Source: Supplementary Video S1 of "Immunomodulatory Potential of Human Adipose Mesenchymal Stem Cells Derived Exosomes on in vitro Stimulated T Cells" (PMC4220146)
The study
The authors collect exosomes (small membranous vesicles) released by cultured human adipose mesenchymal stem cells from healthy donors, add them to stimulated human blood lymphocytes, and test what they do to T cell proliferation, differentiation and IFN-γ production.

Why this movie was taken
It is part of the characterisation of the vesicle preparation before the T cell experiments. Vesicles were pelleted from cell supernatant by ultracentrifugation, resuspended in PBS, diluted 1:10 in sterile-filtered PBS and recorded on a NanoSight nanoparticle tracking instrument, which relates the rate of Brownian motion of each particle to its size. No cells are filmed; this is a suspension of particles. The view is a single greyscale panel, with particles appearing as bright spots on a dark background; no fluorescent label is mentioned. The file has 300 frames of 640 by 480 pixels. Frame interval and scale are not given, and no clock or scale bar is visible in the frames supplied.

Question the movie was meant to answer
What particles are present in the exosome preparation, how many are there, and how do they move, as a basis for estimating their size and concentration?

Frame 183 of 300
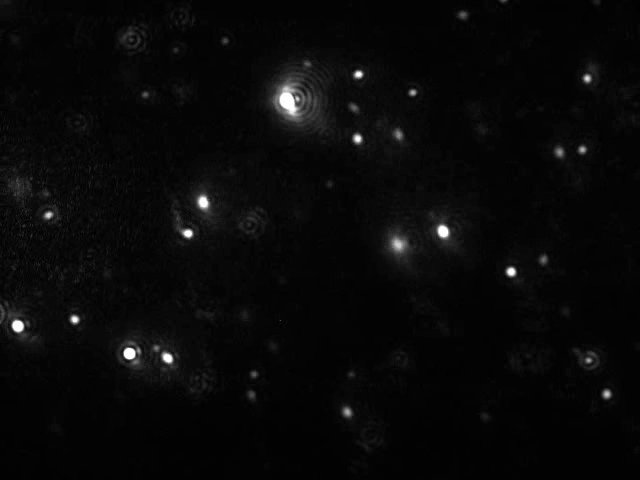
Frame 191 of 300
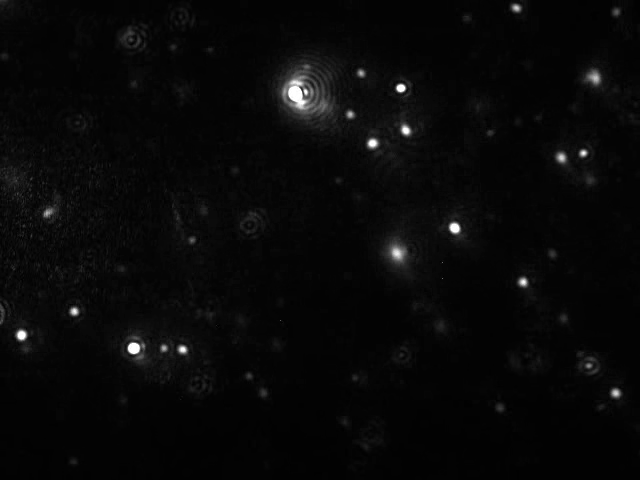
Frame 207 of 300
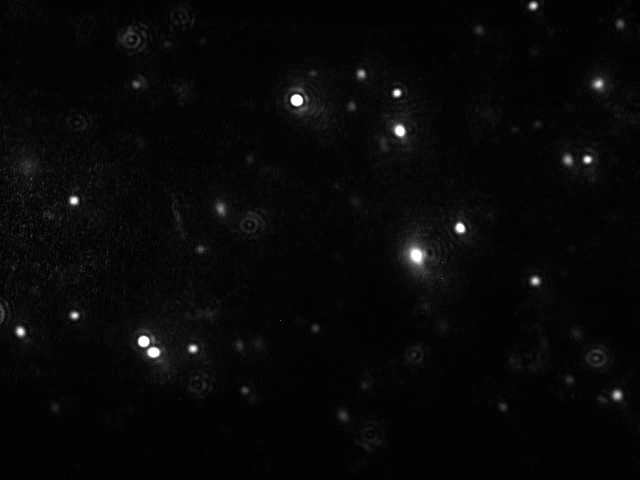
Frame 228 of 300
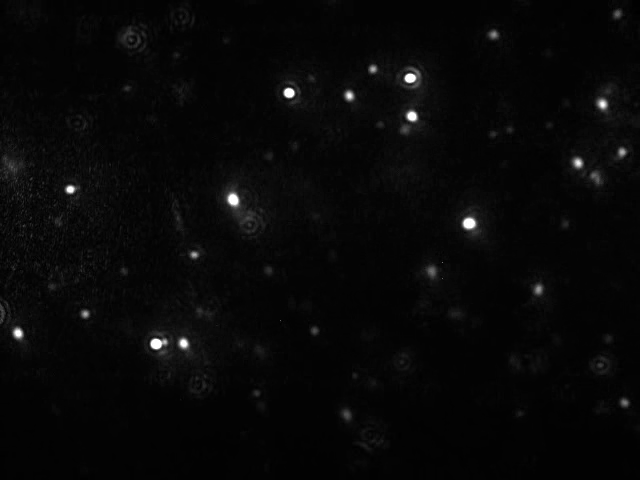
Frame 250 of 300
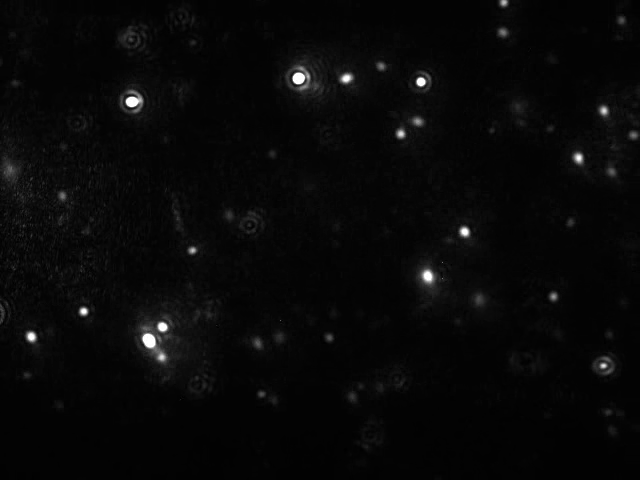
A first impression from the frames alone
Two well-separated vesicles keep a nearly constant spacing and direction for about 70 frames. On the contact sheets the lower vesicle stays almost directly below the ringed one at every sampled frame from 188 to about 257. The gap hardly changes while the pair steps left near 206-207 and then moves steadily right. Afterwards the gap narrows, and it is clearly shorter by 274-300. They never touch in this stretch, so contact aggregation cannot explain it. Independent walkers should usually change spacing by much more over this time. Possible causes are a long, weakly scattering tether (hyaluronan, DNA or a membrane thread), light-mediated or hydrodynamic coupling, or chance between two slow particles picked from many pairs. Faint fringes between them show that their scattered light overlaps, but fringes alone do not show a force. My positions are by eye, and identity is least certain near 250.

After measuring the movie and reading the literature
Two vesicles that keep distance, probably by chance
Two fat-stem-cell vesicles really do stay about 38 pixels apart for 70 frames, but their frame-to-frame jiggles show no detectable correlation and the gap changes freely before and afterwards, so a chance quiet spell is the best explanation, although a brief soft link cannot be excluded.

The clip shows vesicles from human fat-derived stem cells jiggling in salt solution. The first reader noticed a ringed vesicle and a bright one below it that seem to travel together. Is a thread, light or fluid holding them?

The sighting is sound. For this one pair, the gap is 38.2 +/- 3.3 px from frame 188 to 257, and the line joining them turns by only 5.7 degrees SD. Identity was checked by eye, and leaving out frames where a third particle comes close changes little. About 20 px of the rightward travel is drift of the whole field.

Some results favour a link. A preset window this quiet is expected in about 1% of free pairs. Over ten frames the two displacements correlate at 0.63, unusual even for equally quiet simulated free pairs (1.4%). In plain pixels only 6 of 1,214 other pairs are as quiet, and none is both as quiet and as correlated. A soft spring would hardly show in single steps, so the step test is weak here. Adding hyaluronidase or DNase, or changing laser power, cannot be done from a movie.

More speaks against it. Single steps correlate at 0.03 (SE 0.12) in the window and about zero over the movie, where relative motion equals the sum of the separate motions, 9.9 against 9.9 px2. The gap has no preferred length over the clip: it wanders from about 74 px to 53, 38 and finally 14. The slow shared motion is confined to the first half of the window: ten-frame correlation is 0.86 there and -0.18 in the second, although the gap is held in both. A link should act throughout.

Selection matters too. A free pair watched for 300 frames has an equally quiet window about 16% of the time. Allowing for diffusion rate, 36 of 1,214 other pairs are as quiet, 25 of them among 850 pairs more than 200 px apart, where an interaction is implausible. Two of those 850 also match the ten-frame correlation. Near pairs seem quieter (4 of 73), but only 1 of 62 once these two vesicles are left out. Pooled neighbours at 30-80 px share no ten-frame motion within error.

The paper reports only size and concentration. Pair-correlated diffusion is known in colloids (the nearest paper), and optical binding in tweezers; neither is shown here. There is no second movie. What is seen is a steady gap; its cause is untested. I judge chance most likely (about 85%) and leave 5% for a brief soft link.

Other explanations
1. Transient soft link between the two vesicles, about 5%. For: a simulated spring (relaxation 3-5 frames) gives a similar spread and would hardly show in single steps (expected 0.04-0.08), so the step test has little power against it. Against: the gap was 40-53 px for most of frames ~110-185 and reaches 14 px later, so it must form and release within the clip; slow shared motion disappears in the second half; direction is held about as well as length, where a length-only rod would let the angle wander by about 10 deg (observed 5.7; within the simulated 5-95% range, so weak evidence). No thread seen.
2. Local flow shared by neighbours, about 5%, mainly for the first half. For: particle 125 correlates 0.37 and 0.49 at lag 10 with A and B. Against: four other neighbours give -0.36 to 0.16, and pooled lag-10 correlation is -0.019 +/- 0.026 (30-50 px) and 0.015 +/- 0.020 (50-80 px).
3. Hydrodynamic coupling as the cause, about 2%. Expected only at a few per cent at this spacing (estimate; scale not given in this file). Pooled step correlation at 30-50 px is 0.021 +/- 0.012. It cannot hold a spacing.
4. Optical binding, about 1%. Not tested here; fringes show overlapping scattered light, not force.
5. Tracking or camera artefact, about 2%. Eye checks agree; steps are uncorrelated for pairs >80 px; excluding third-particle frames changes nothing.

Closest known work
Nearest: PMC3896385 (opened, passages): correlated diffusion of colloid pairs from cross displacements. Same measurement; it is an ensemble hydrodynamic effect near an oil-water interface, not one pair holding station.
PMC5159810 (opened, passages): lateral optical binding between two 1.5 um particles in optical tweezers. Same proposed force; very different particles and light.
PMC6440078 (opened, passages): adipose stem-cell vesicles carry CD44, and hyaluronan affects their uptake. Makes a tether conceivable; no vesicle-vesicle thread in the passages read.
PMC8478152 and PMC3760643 (both opened, passages): drift and convection in nanoparticle tracking; no pair analysis in the passages read.
PMC9926842 (search result only): stem-cell migrasomes on retraction fibres, a possible source of linked vesicles.
What is left as new: nothing established; one post hoc pair.

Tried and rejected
Camera shake or unremoved drift: far pairs uncorrelated.
Identity swap near frame 250: rejected by eye.
First pair ranking was contaminated by static dust rings and close duplicates (<25 px, step correlation 0.36); redone in checks. Pairs at 12-30 px still correlate (0.09 at lag 1, 0.19 at lag 10), so the statistic can detect shared motion, though centroid overlap may cause part of it.
Permanent tether: rejected, the gap spans 74 to 14 px.
Rigid link: the observed separation SD (3.3 px) exceeds the simulated stiff-rod range (1.4-2.1 px).
Near-pair excess as support for coupling: rejected, 1 of 62 without A and B.
Spring simulations as positive control showed low power of the single-step test.

